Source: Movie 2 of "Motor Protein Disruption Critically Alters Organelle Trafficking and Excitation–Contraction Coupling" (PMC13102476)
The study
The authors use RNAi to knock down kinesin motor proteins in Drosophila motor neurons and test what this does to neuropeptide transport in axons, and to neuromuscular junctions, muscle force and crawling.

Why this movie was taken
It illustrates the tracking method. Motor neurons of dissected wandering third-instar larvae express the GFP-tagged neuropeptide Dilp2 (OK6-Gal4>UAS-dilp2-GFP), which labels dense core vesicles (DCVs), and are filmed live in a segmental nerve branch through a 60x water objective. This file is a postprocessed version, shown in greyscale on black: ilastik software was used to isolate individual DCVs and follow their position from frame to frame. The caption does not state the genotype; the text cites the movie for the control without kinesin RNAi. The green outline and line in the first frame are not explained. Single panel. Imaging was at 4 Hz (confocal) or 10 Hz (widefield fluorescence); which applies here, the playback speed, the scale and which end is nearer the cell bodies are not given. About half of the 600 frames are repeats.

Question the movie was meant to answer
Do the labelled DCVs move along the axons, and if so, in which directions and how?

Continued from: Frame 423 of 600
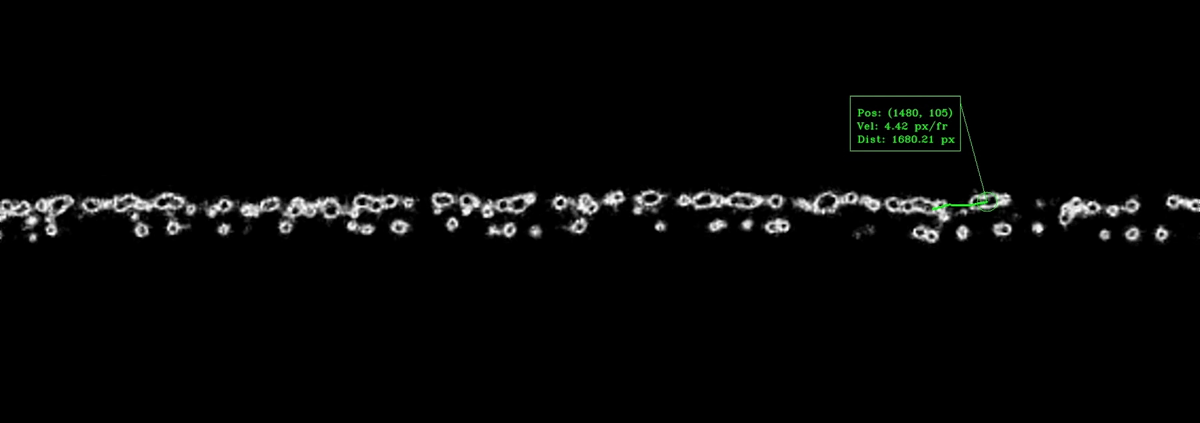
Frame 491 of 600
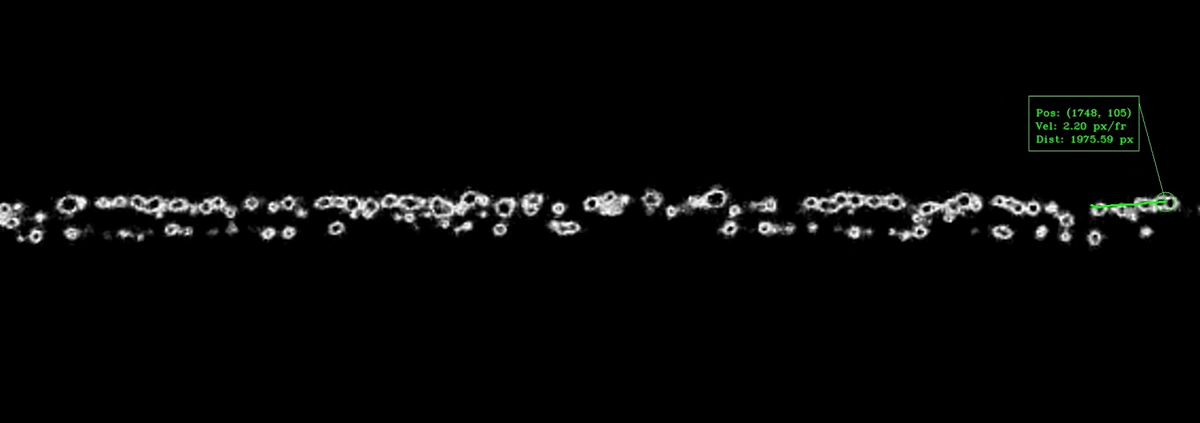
Motors carry the tracked DCV through another run, pause and run cycle in the original direction, bringing it close to the far end of the imaged axon. It moves fast and nearly straight at first, slows mid-interval, then almost stops, with a path about three times its net gain. It then re-accelerates and holds a pace similar to the first run. The jitter fits brief opposing steps or localisation noise.

The DCV just ahead slows and restarts with it, their spacing almost unchanged during the stall. This revives the idea of a shared local condition, such as a common track, but the tracked DCV restarts after that leader has begun opening a gap or together with it; I cannot tell which. A signal between the rows stays fixed throughout while the tracked DCV passes it, so it is probably a paused or tethered DCV that does not block the axon.

In the lower row, one DCV runs up to a nearly stationary one until they merge optically; separate puncta later reappear ahead, though identities may have swapped. Behind the tracked vesicle, another lower-row DCV runs steadily the opposite way across a sparse gap, where it can be followed without ambiguity. A further one comes back from the far end, so vesicles enter this stretch from both ends.

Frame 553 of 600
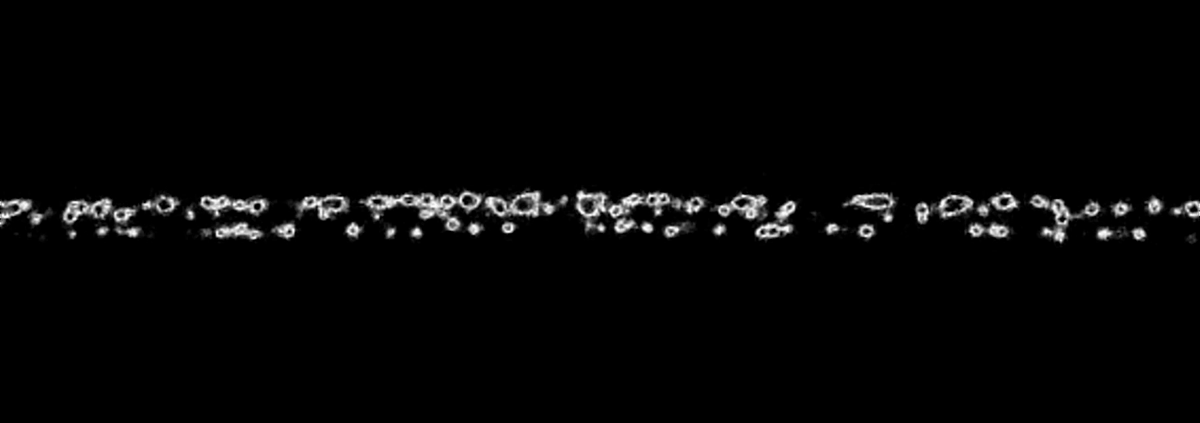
Motors deliver the tracked DCV to the far end of the imaged axon, where its record stops early in the interval. In the last stretch with an overlay it is still moving the original way, without a reversal. The overlay disappears close to the image edge, so the vesicle probably travelled out of view or was lost in crowding; nothing shows it stalling, being captured or releasing its peptide. Across its track, motors repeatedly drove runs between slowdowns and jittery pauses, without a sustained reversal.

Transport continues without it. More upper-row DCVs occupy this end in changing groups, and a lower-row DCV runs toward the edge at a nearly constant pace. Farther back in that row, another DCV holds position throughout, and the signal between the rows also stays nearly fixed while neighbours change. This again fits local tethering or disengaged motors. A lower-row DCV meanwhile pauses, then runs the opposite way through oncoming vesicles, so the reverse flow goes on as well. Outward remains unassigned.

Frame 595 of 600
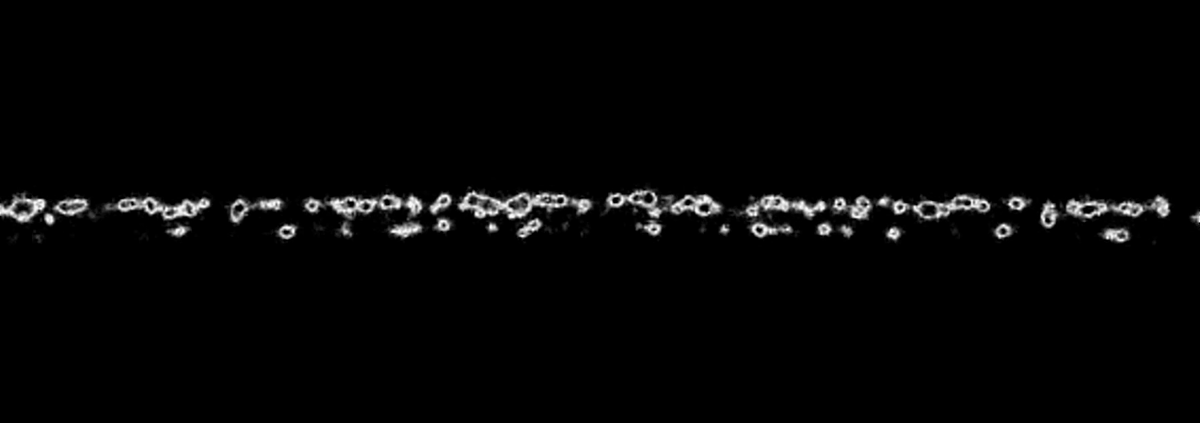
Motors keep supplying vesicles to this stretch of axon right to the end. In the upper row, a DCV at the front of a group runs across a sparse region at a nearly constant pace and gains on the slower DCVs ahead, so vesicle speeds differ even within one row. Crossing that same sparse region, another upper-row DCV runs the opposite way, meets an oncoming one and reappears behind it.

In the lower row, a DCV apparently runs in, then holds position for the second half, while neighbours move on and upper-row DCVs pass alongside. Ahead of it, another creeps, speeds up and slows again, while a third barely advances throughout. The signal between the rows shifts slightly backward, then stays fixed, which could be loose tethering, a very short reverse step or overlap with passing vesicles.

The movie thus shows DCVs moving both ways, with a strong excess in the tracked vesicle's direction, in runs broken by pauses that probably reflect changing motor engagement or tethering. In other work on the same kind of larval motor axons, both flows are large and outward traffic is moderately in excess (PMC12772503), so the majority flow here is perhaps outward, carried by kinesin. Without knowing where the cell bodies lie, that remains a guess.

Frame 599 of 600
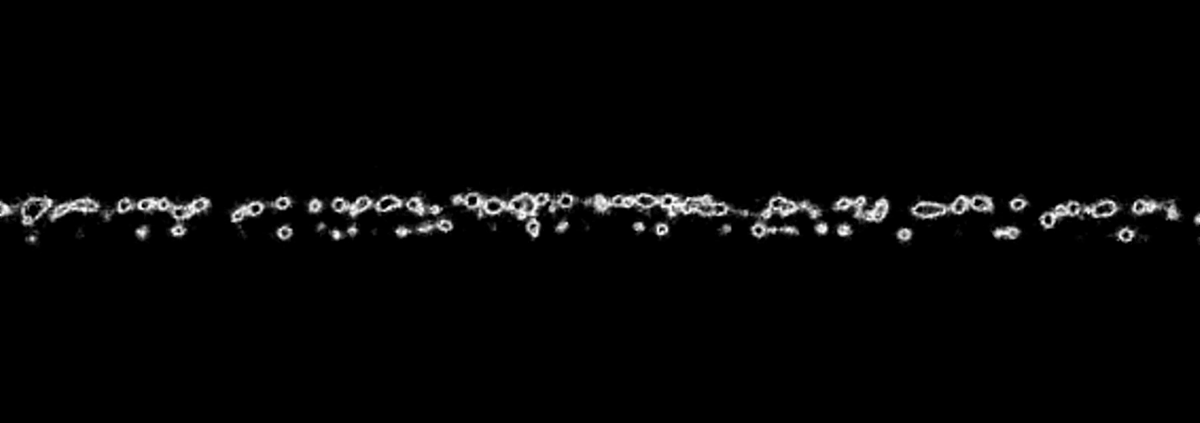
Motors are still moving individual DCVs in the original direction as the movie ends, although only a few frames have passed and displacements are small. In the upper row, one compact signal opens into two as its leading DCV moves ahead of one that lags. This again supports DCVs overlapping by chance rather than a fixed aggregate.

In the lower row, one DCV advances steadily and another creeps, while several hold position. Moving and paused vesicles therefore coexist to the last frame, probably reflecting each vesicle's motor engagement or tethering. This interval is too short to judge reverse transport. The movie ends with two-way, intermittent traffic strongly biased one way, and with the direction of the cell bodies still unknown.

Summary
Motor neurons make Dilp2-GFP-loaded DCVs in their cell bodies and, as known from other work, kinesins carry them outward and dynein inward along axonal microtubules. At frame 1, DCVs already stock two parallel rows, probably two axons or bundles. By frame 37, individual DCVs are clearly transported, most one way and a minority the other.

One tracked DCV crosses almost the whole stretch, leaving view or being lost near frame 505. Motors drive it in repeated runs, broken by slowdowns or jittery pauses (around frames 69–105, 165–207, 243–269, 377–423 and 423–491). Its measured path is only about 15% longer than its net advance by frame 423, and it never reverses for long. These switches probably reflect motor engagement, tethering or crowding.

Other DCVs run, creep or hold still at the same time in both rows, so this is not drift of the nerve. Reverse runs recur from beginning to end, some as fast as the forward ones. A few lower-row sites stay occupied for most or all of the movie while other vesicles pass. Both rows become more populated: the lower row goes from about 20 to about 30 detectable puncta, through net arrival of vesicles or changing detection. Capture and peptide release are not seen.

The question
The movie answers most of it. DCVs clearly move along the axons: the tracked vesicle's advance until frame 505 and independent runs in the lower row show it. How they move is also fairly clear: intermittent, directed runs suggest motor transport, with pauses best seen at frames 105, 269, 423 and 491.

They move in both directions. The clearest reverse runs are in the lower row (frames 137–165, 212–245, 310–355, 450–478 and 518–550), with others in the upper row (41–74 and 550–570). Forward movement predominates: in the lower row, vesicles that could be followed moved forward roughly ten times as often as backward, though crowding, merged outlines and identity swaps make this ratio approximate. Without the cell-body side, I cannot call either flow anterograde or retrograde, or assign a motor. Physical speeds need scale and timing.

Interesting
1. Neighbouring DCVs sometimes slow and restart together (frames 207, 423, 491). They may share a microtubule track or local obstacle. Confidence is low: chance and identity swaps remain possible, and the tracked vesicle does not slow preferentially where signal persists longest. Test: image DCVs with labelled microtubules and mitochondria, and ask whether pauses recur at the same sites more often than in randomised tracks.

2. Some positions stay occupied while vesicles arrive, leave and pass, including one lower-row site filled in every frame and a signal between the rows (frames 491–595). They may hold tethered DCVs or DCVs without engaged motors, or be sites where different vesicles pause in turn. Confidence is high that the sites persist, low on the cause. Test: photobleach one site and see whether new vesicles stop there.

3. The reverse flow is real but small here. In other work on control larvae with the same kind of label, both flows are large with a moderate outward excess (PMC12772503), and the companion unprocessed recording shows many vesicles crossing in both directions. The majority flow is therefore perhaps outward, with return traffic under-represented because processing or crowding hides it. Confidence is moderate on undercounting, low on orientation. Test: photobleach a segment of known orientation and count DCVs entering from each end, comparing raw with processed data.

